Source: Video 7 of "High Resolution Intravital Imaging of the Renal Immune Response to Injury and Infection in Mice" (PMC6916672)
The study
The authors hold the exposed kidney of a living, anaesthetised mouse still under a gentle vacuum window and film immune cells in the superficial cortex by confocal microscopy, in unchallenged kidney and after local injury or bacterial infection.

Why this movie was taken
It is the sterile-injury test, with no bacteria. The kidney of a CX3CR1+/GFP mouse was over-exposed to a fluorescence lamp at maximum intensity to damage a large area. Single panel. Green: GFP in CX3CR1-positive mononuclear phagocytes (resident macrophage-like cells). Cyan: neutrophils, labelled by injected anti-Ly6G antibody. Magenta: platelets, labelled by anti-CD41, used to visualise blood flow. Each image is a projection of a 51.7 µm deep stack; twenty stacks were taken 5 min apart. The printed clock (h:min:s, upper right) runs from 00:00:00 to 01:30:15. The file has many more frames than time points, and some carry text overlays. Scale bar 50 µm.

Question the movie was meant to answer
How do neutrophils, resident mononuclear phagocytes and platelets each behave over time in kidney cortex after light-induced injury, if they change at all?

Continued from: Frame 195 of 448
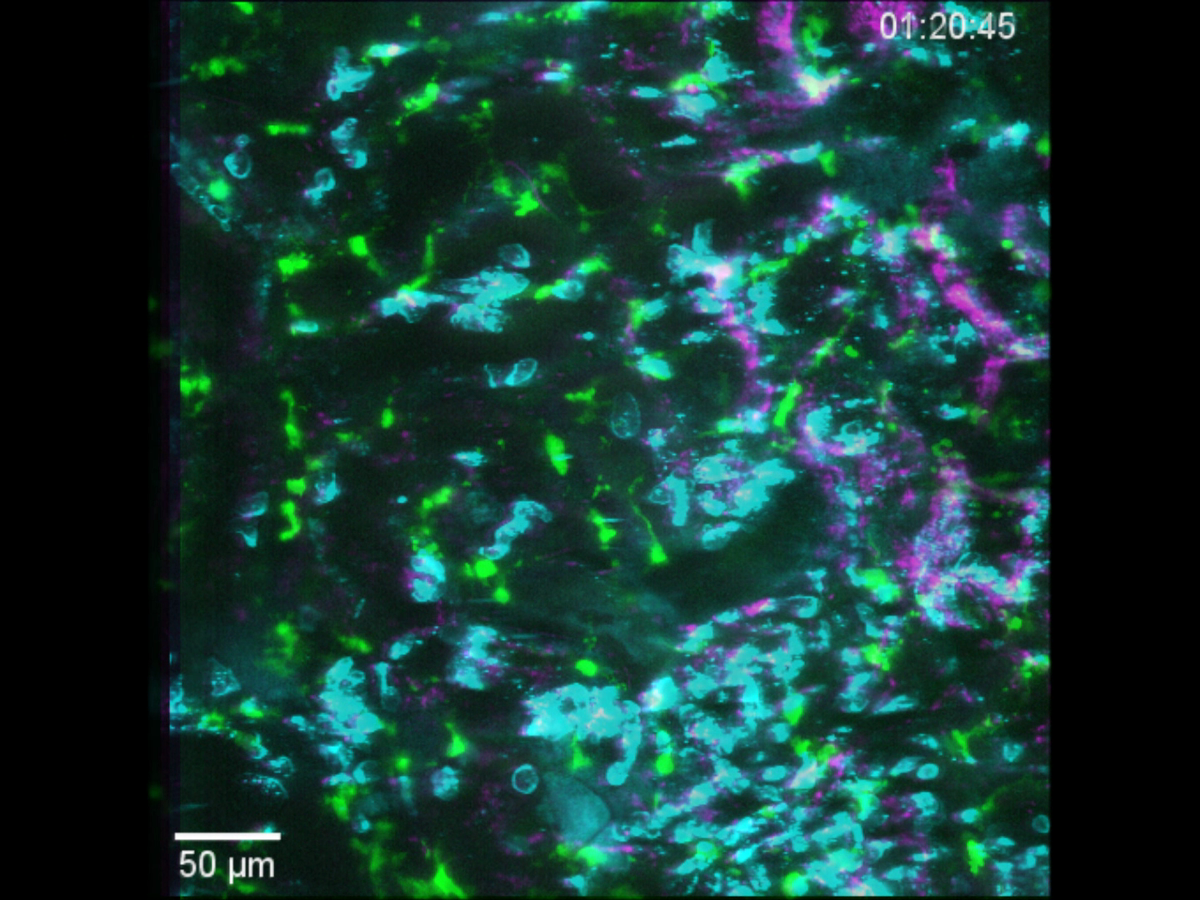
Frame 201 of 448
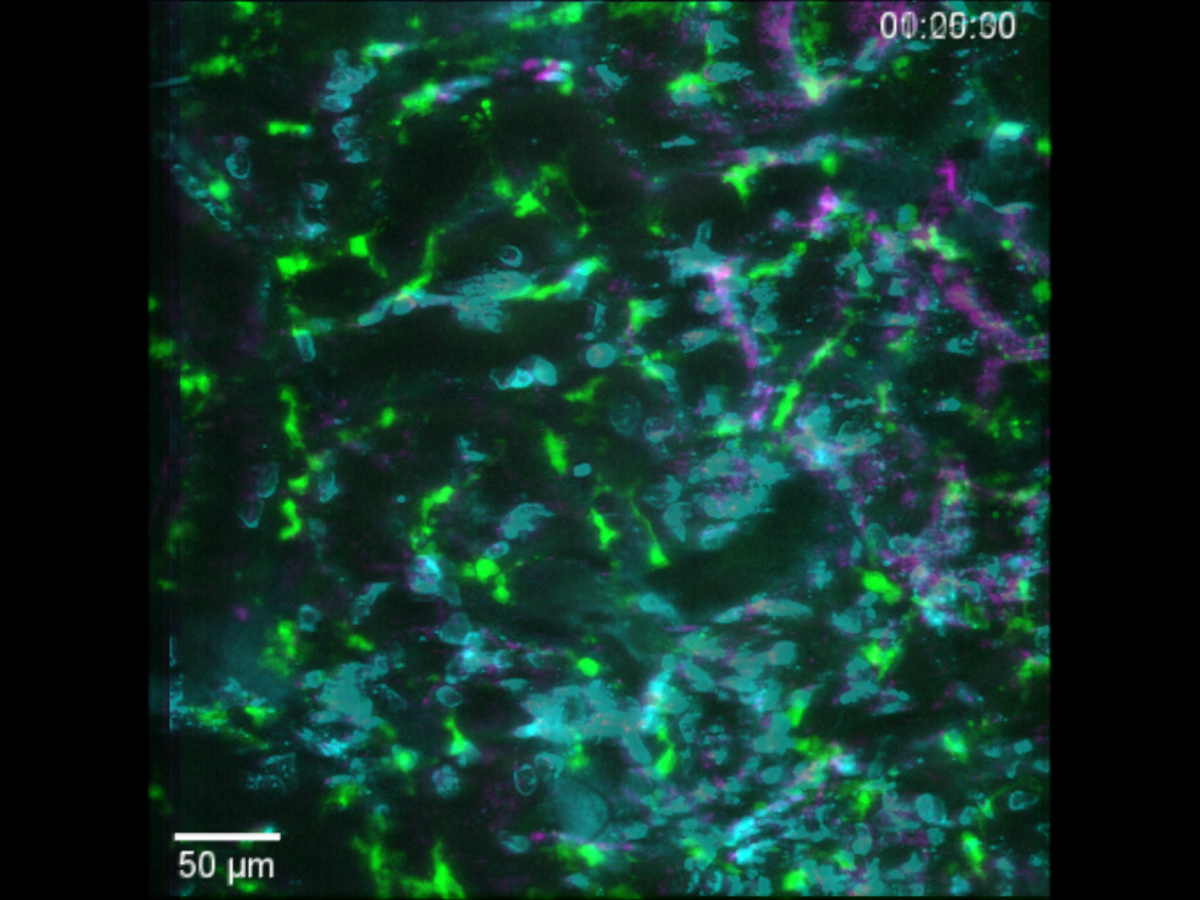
The neutrophil swarms persist at 85 minutes, and nothing suggests that they are resolving. In the single new stack, Ly6G-positive cells still pack the lower tubules, some curving around a small dark profile, and the compact group farther up stays along its tubule edge. Rounded neutrophils appear between that group and the central swarm, which fits continued arrival or crawling. This stack is shown only within a blend, which flattens bright cells into patches, so finer changes in packing cannot be read from it.

CX3CR1-GFP phagocytes, including the long-process pair, remain recognisable in place. Platelet CD41 persists in the edge vessel and capillary tangle, consistent with adherent material or obstructed flow rather than brief transit.

The later weakening of Ly6G and CD41 is not neutrophil departure or platelet clearance: the overlapping clock digits indicate a dissolve from the 85-minute stack, apparently back to the start, so the blended cells cannot be read as one time point.

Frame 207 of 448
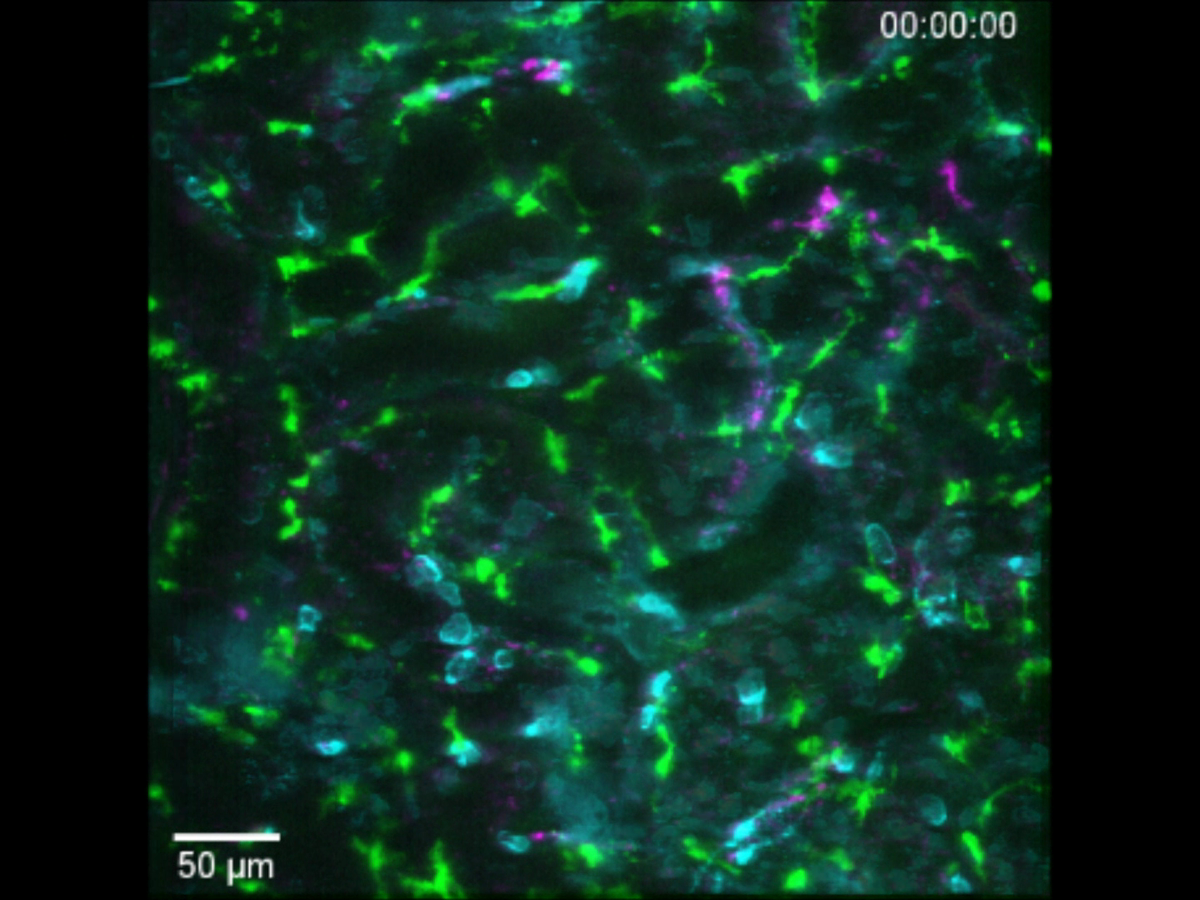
The injury response has not reversed here. The clock is back at zero, so the apparent loss of neutrophils and platelets is the dissolve finishing, and faint Ly6G shapes left among the lower tubules are residue of the late stack.

The return does give a direct before-and-after comparison. Early on, Ly6G-positive neutrophils are mostly separate cells or small groups where the late swarms pack the tubule borders. Away from the marked damage, many CX3CR1-GFP phagocytes match the late network, including the pair beside the dark tubule, supporting local residence rather than migration into swarms. Beside the damage, branched cells reappear where the late stacks showed mainly beads and short pieces. Those phagocytes therefore lost their shape during the recording, probably through injury, though a local depth shift could contribute.

CD41 already marks the capillary running down from the junction, so that track is not wholly a new deposit. The upper-edge vessel and the tangle carry far less, consistent with later platelet accumulation there.

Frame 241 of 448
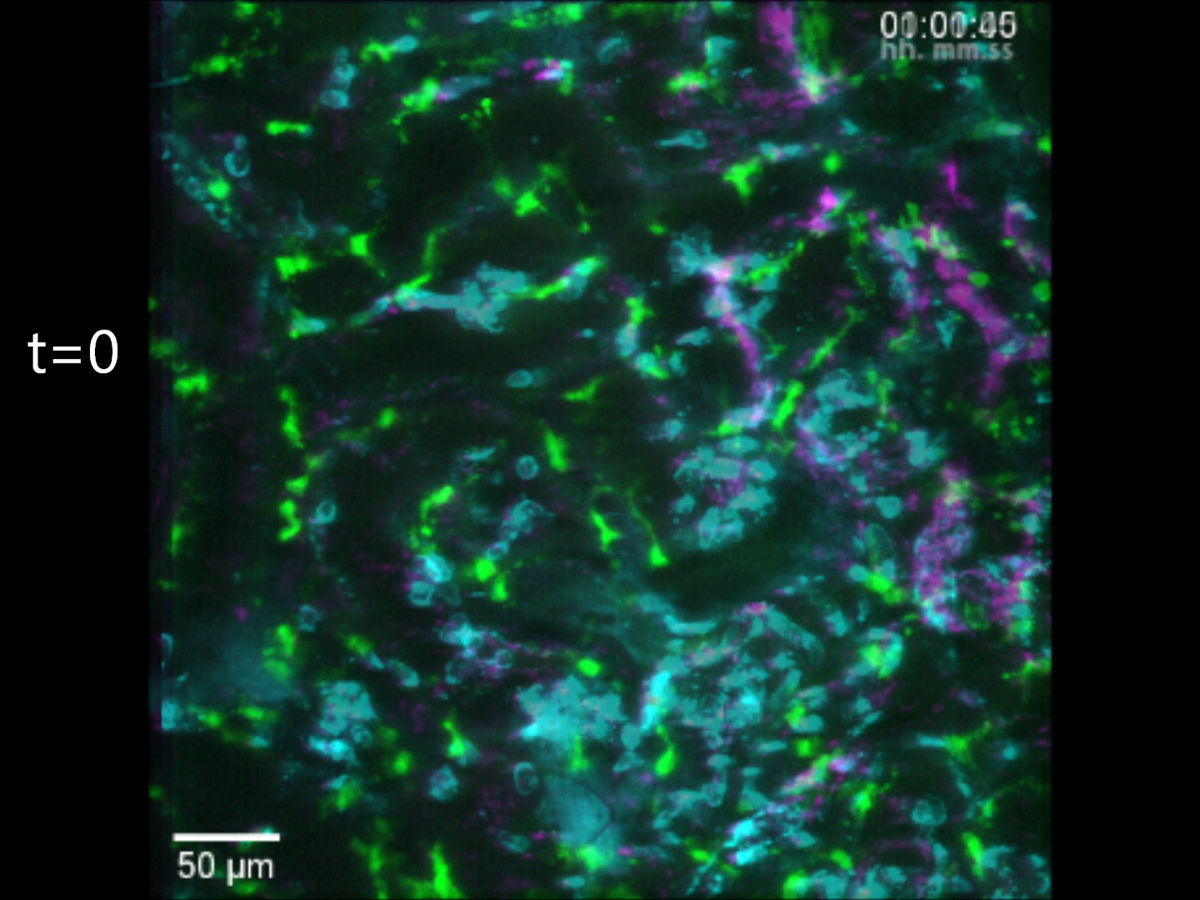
The neutrophils have not suddenly flooded in. The authors hold the zero-time stack, labelled t=0, then dissolve it into a late stack, so the change sums up the long response and gives no rate. The late clock is unreadable under the overlap. The clean zero stack confirms that the faint Ly6G shapes among the lower tubules were residue: only a few separate neutrophils lie below the dark tubule there, where swarms later pack in. Neutrophils also mass above that tubule and between elongated phagocytes farther up, yet they spare its interior, consistent with accumulation in capillaries or interstitium.

Platelet CD41 gains most in the upper-edge vessel, a diagonal vessel and the capillary tangle, which probably reflects adhesion or stalled flow. The neutrophil clusters also contain CD41, as finer grains easily hidden by bright Ly6G, so platelets could help retain cells there alongside local cues or neutrophil self-amplification.

Many CX3CR1-GFP phagocytes overlay themselves even inside the swarms and could signal from where they sit. Beside the diagonal vessel, by contrast, branched cells give way to beads.

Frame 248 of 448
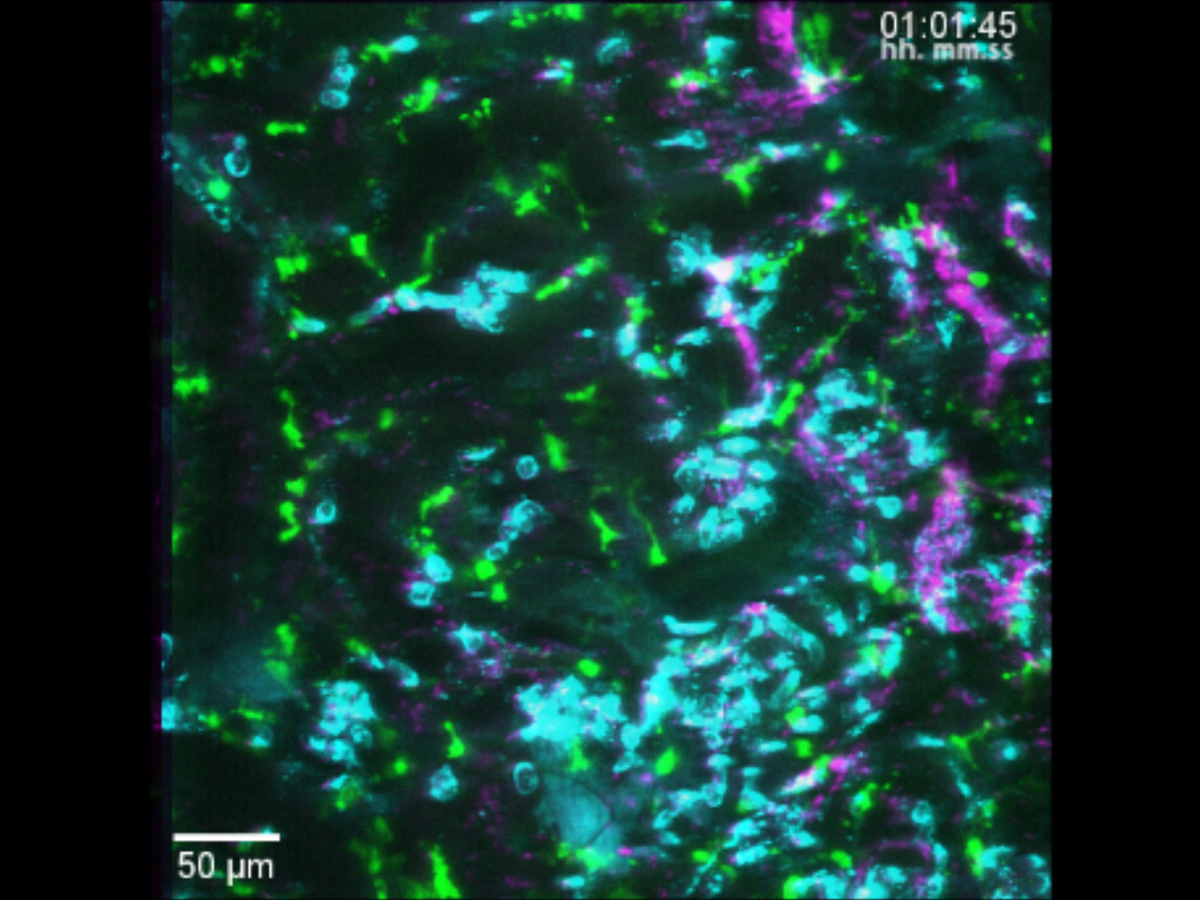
The cells themselves do nothing new here: the dissolve resolves to a single stack at 61 minutes, so the comparison in my last note covers about the first hour, not the full response. By then, neutrophils have assembled into clusters beside and around tubules, and the central cluster is still separable into individual Ly6G-positive cells. Its later tightening therefore probably reflects closer packing or further arrivals.

Platelet gain is widespread but uneven. CD41 is strongest in the upper-edge vessel, the diagonal vessel and the tangle, and finer grains thread the neutrophil clusters. Several small patches from zero have weakened or gone, as expected if some platelets were passing through while others adhered or stalled.

Many CX3CR1-GFP phagocytes persist. A few near the upper tubules show shorter or fainter processes, from local retraction or a slight depth shift, while beside the damage several are reduced to rows of beads. The round GFP cell on the diagonal vessel sharpens as the zero stack fades, so it was not there at the start. That fits a mobile monocyte better than a resident cell.

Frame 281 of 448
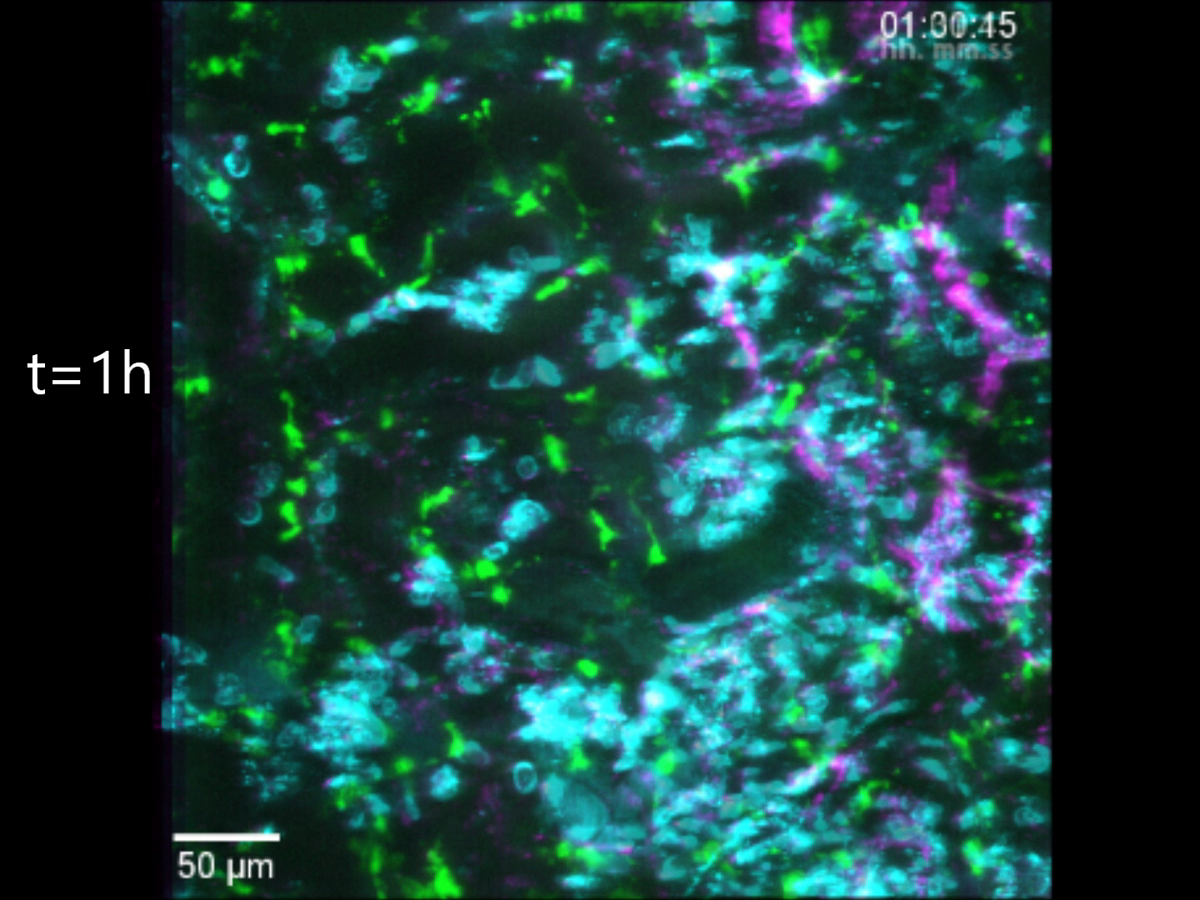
Neutrophil recruitment goes on after the first hour and reaches tissue that was still sparsely occupied. The authors hold the 61-minute stack, then dissolve it into a later one, probably the last at about 90 minutes given the overlapping digits. The blend superimposes two neutrophil populations and exaggerates packing, so the firmest evidence is Ly6G-positive cells emerging where 61 minutes had none: beside the phagocyte-lined tubules away from the main swarm, between upper tubules, and along the lower border of the dark tubule. Its interior still stays largely clear. Such spread fits continued capture from blood plus crawling, driven by danger signals and perhaps neutrophil self-amplification. Gain remains smallest in the cortex farthest from the marked damage.

Most CX3CR1-GFP cells, including the long-process pair, keep nearly full brightness through the blend, so they occupy the same sites in both stacks, even beside swarms. The round GFP cell on the diagonal vessel fades, again fitting a mobile monocyte. CD41 persists in the major vessels and tangle and still rises modestly among the swarming neutrophils, so platelet and neutrophil gains continue together there.

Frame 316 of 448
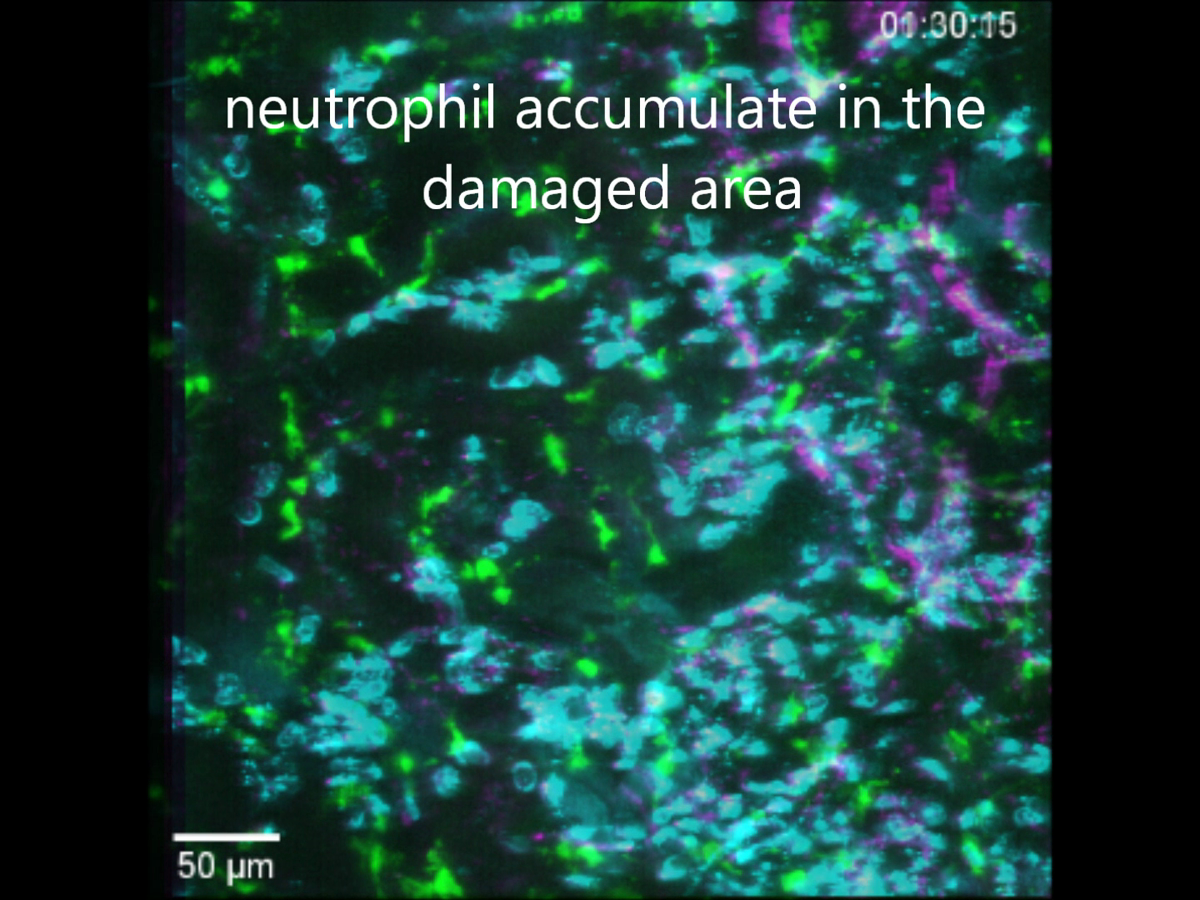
Neutrophil accumulation persists to the end of the recording, with no sign of resolution at 90 minutes. The dissolve clears to that last stack, and the apparently continuous lower swarm separates into many distinct Ly6G-positive cells, often elongated and arranged in rows or arcs. This confirms that the blend exaggerated their packing. Neutrophils in the central cluster also lie stretched along one another beside the dark tubule, whose interior stays largely clear. Such shapes fit crawling or confinement in capillaries and interstitium, though a single stack cannot show movement.

The pair above that tubule and the cells around the platelet-rich junction sharpen as the 61-minute image disappears, so they belong to the late population; a rounded neutrophil farther down fades and had moved or left. Many CX3CR1-GFP phagocytes keep their sites. CD41 remains as strong in the edge vessel and tangle as at 61 minutes, but brighter Ly6G now covers more of it. The authors' caption stresses accumulation in the damaged area, which matches the much sparser far side. The final dimming is the start of another dissolve.

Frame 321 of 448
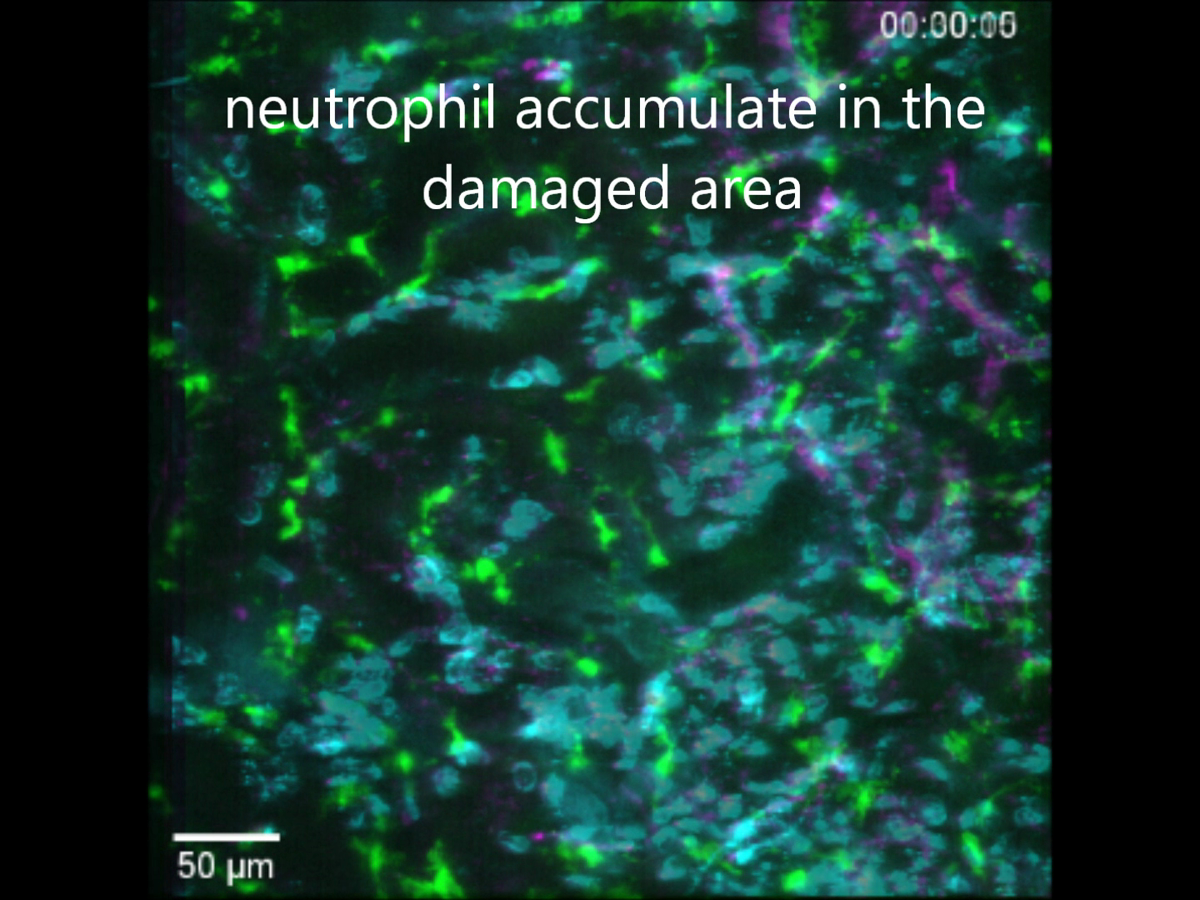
Neutrophils are not leaving the injured cortex, nor are platelets clearing. The overlapping clock digits show the 90-minute stack dissolving back toward zero.

The mix now compares start and end directly. Most swarm neutrophils, around the dark tubule and below it, dim together, so they accumulated during recording. An oblique Ly6G-positive row below re-emerges from the zero stack, and a few spots keep their brightness, either zero-time cells or sites occupied at both times, though not necessarily by the same cells.

Many CX3CR1-GFP phagocytes stay at nearly full brightness, including the long-process pair and several bodies inside the swarm, confirming their residence across 90 minutes. One elongated cell above the dark tubules regains a continuous process, so it may have retracted slightly or shifted in depth. Nearer the damage, beaded GFP gives way to branched zero-time cells, so residence was not preserved everywhere. CD41 in the edge vessel weakens while the junction capillary holds, again separating platelet gain from signal present at zero.

